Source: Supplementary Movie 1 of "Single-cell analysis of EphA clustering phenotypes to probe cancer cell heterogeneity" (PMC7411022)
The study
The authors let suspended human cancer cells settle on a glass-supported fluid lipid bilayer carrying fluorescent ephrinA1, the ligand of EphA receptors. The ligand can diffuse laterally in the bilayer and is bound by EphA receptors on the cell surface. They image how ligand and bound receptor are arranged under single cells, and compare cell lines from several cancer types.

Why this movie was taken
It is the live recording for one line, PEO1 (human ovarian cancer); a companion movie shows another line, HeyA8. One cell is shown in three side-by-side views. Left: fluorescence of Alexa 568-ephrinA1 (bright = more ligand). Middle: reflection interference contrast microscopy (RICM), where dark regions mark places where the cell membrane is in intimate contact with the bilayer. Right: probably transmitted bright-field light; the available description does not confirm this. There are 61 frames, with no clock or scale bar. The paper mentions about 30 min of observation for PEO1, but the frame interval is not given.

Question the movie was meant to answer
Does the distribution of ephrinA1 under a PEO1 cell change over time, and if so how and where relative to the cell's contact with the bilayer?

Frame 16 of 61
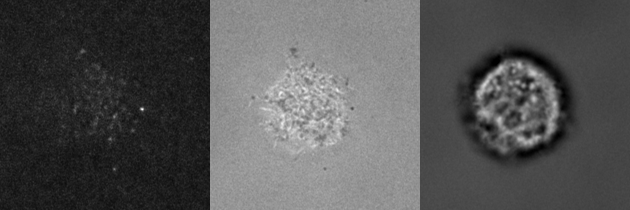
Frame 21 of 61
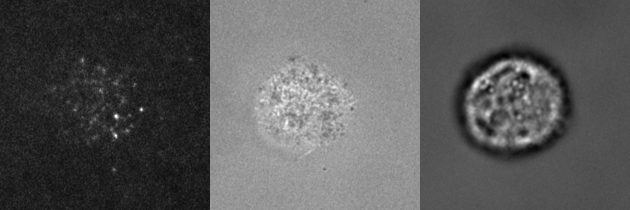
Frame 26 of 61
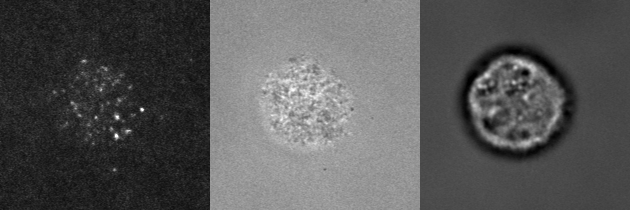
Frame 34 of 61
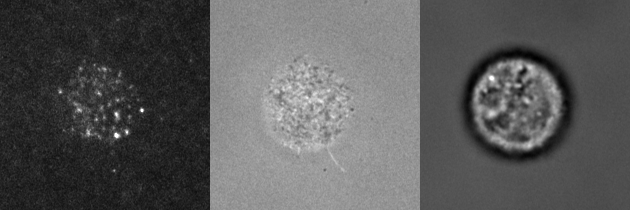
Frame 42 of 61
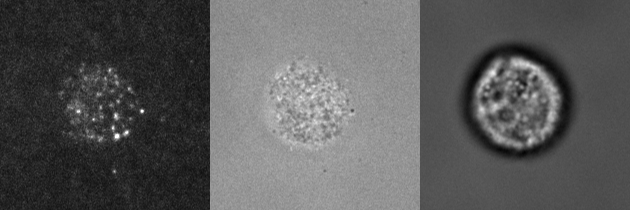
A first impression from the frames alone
EphA-ephrinA1 clusters grow nearly in place and become peripheral instead of gathering centrally. The frames show ligand first as faint interior specks. It ends as clusters concentrated in the outer half of the footprint, while the first bright marginal cluster keeps roughly its position from about frame 18. In other work, some breast cancer lines on similar ephrinA1 bilayers carry receptor clusters inward, and this movie's description invokes active cytoskeletal transport. Here, clear movement is limited to a few edge clusters and one tangential merger. Inference: the peripheral cortex may bind or hold clusters, or apposition may simply be closer there, so capture outweighs transport.

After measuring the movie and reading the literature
Ligand clusters move little and stay scattered
Under one ovarian cancer cell, clusters of a bound signalling ligand brighten while moving only modestly, and the early bias of ligand towards the middle evens out, but the ligand does not collect at the edge and its final layout cannot be told from random scatter.

The first reader's stronger claim, that clusters become peripheral because the edge holds them, did not survive measurement. The weaker one, that they move little, did in one cell, and the authors already report it.

When a PEO1 cell settles on a fluid bilayer carrying ephrinA1, its EphA receptors capture mobile ligand. Early on, ligand is densest in the middle. By the end the innermost fifth has fallen from 1.66 to 0.97 of the mean and a mid-radius ring is highest. But the outermost fifth is always poorest, the outer half by area never exceeds 43% of the ligand, and the 29 late clusters fit random scatter (P=0.18). Drawn from contact instead of ligand, the footprint still has an above-average centre. The one HeyA8 cell loses its central bias too.

On movement, 23 of 39 long-lived puncta ended within 5 px (roughly 0.6 um) of their start, and 33 of 39 brightened more than a fixed particle did. Both held for only 19 of 39. Net radial movement was not significant. 'In place' must not be read strictly: fixed spots that were bright early gained less later than control spots, and the pattern is half lost within ten frames. Outer puncta lean inward, not significantly in most cuts. HeyA8 puncta move inward significantly, yet a direct comparison between the two cells is not significant.

My reading is descriptive: many small clusters, scattered over close contact, with limited mobility and no detectable net transport. That late sites simply fill in a contact that began centrally is inference. Ligand sits where RICM is dark (correlation -0.56), but RICM did not predict later ligand, so cause is open. Local capture, delivery by small clusters and any actin role are untested; they need faster frames, photobleaching and an actin reporter or inhibitor.

The paper states limited PEO1 mobility against inward transport in HeyA8 and shows this very cell in Fig 2. Fig 1d already shows an outer-weighted scatter in MCF10A, while fixed PEO1 cells in Figs 2a and 3a vary, and Supplementary Fig 4 shows one with no clustering. The nearest other paper opened, PMC8397371, describes trapping at the edges of artificial corrals, a different edge. One caution for readers: the brightest straight line in the PEO1 kymograph matches the stationary particle beside the cell, not a receptor cluster. What is new is a radial profile from one cell, of low interest.

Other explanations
1) Peripheral cortex binds or holds clusters (first reader). For: centre RICM-bright and relatively poorer late. Against: outermost ring poorest throughout; random-placement P=0.18; a few sectors drive it; fixed PEO1 cells in Fig 3a include central and all-over puncta. Needed test, actin reporter or inhibitor, cannot be run. 0.06.
2) Closer apposition away from the centre sets capture. For: RICM-ligand correlation -0.56. Against: no precedence in time, and bonds can themselves darken RICM. Compatible with the main description. 0.2.
3) Slow delivery by moving or merging small clusters. For: fixed bright positions lose out to new ones, pattern decorrelates, outer tracks lean inward. Against: no significant net radial flow; most long tracks brighten while staying within 5 px. Not excluded, 0.2.
4) Outward transport. Against: outer tracks lean inward, 11 inward against 8 outward. 0.03.
5) Footprint, gain or focus artefact. For: how far the centre falls depends on the mask (a check against); fixed particle doubles. Against: both masks show the fall, and gain does not change a normalised profile. 0.06.

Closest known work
Nearest opened: PMC7411022 (source). Same: this cell, limited mobility, contact relation, contrast with HeyA8; an outer-weighted scatter is visible in its MCF10A example (Fig 1d). Left as new: only a measured radial profile for one PEO1 cell, showing loss of central bias without edge enrichment.
PMC8397371 (opened in passages): ephrinA1:EphA2 clusters tend to be trapped at the periphery of membrane corrals through confinement and cell forces. Same receptor and mobile ligand; differs in that the edge is of micron-scale corrals, not the cell footprint.
Salaita 2010 and Lohmuller 2013 are cited there but were not found by search: leads only. PMC8488633 (abstract opening only): T cell receptors at close contacts, a different receptor.

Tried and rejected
Late peripheral enrichment in PEO1 (P=0.18); in HeyA8 the inner-20% share is low (0.137 against 0.234, P=0.03). Outward flow (none). RICM predicting later ligand (near zero). Strict local growth at fixed positions (came out against). Direct PEO1-HeyA8 difference in radial speed (not significant). Positive control: the same tracker finds inward motion in HeyA8. The HeyA8 RICM mask took in a neighbour and filopodia, so its ligand-hull result is preferred. Not runnable: more live PEO1 cells, faster frames, actin reporter or inhibitors, photobleaching. Literature: 9 searches of openly licensed titles and abstracts found no radial ephrinA1 profile for PEO1.

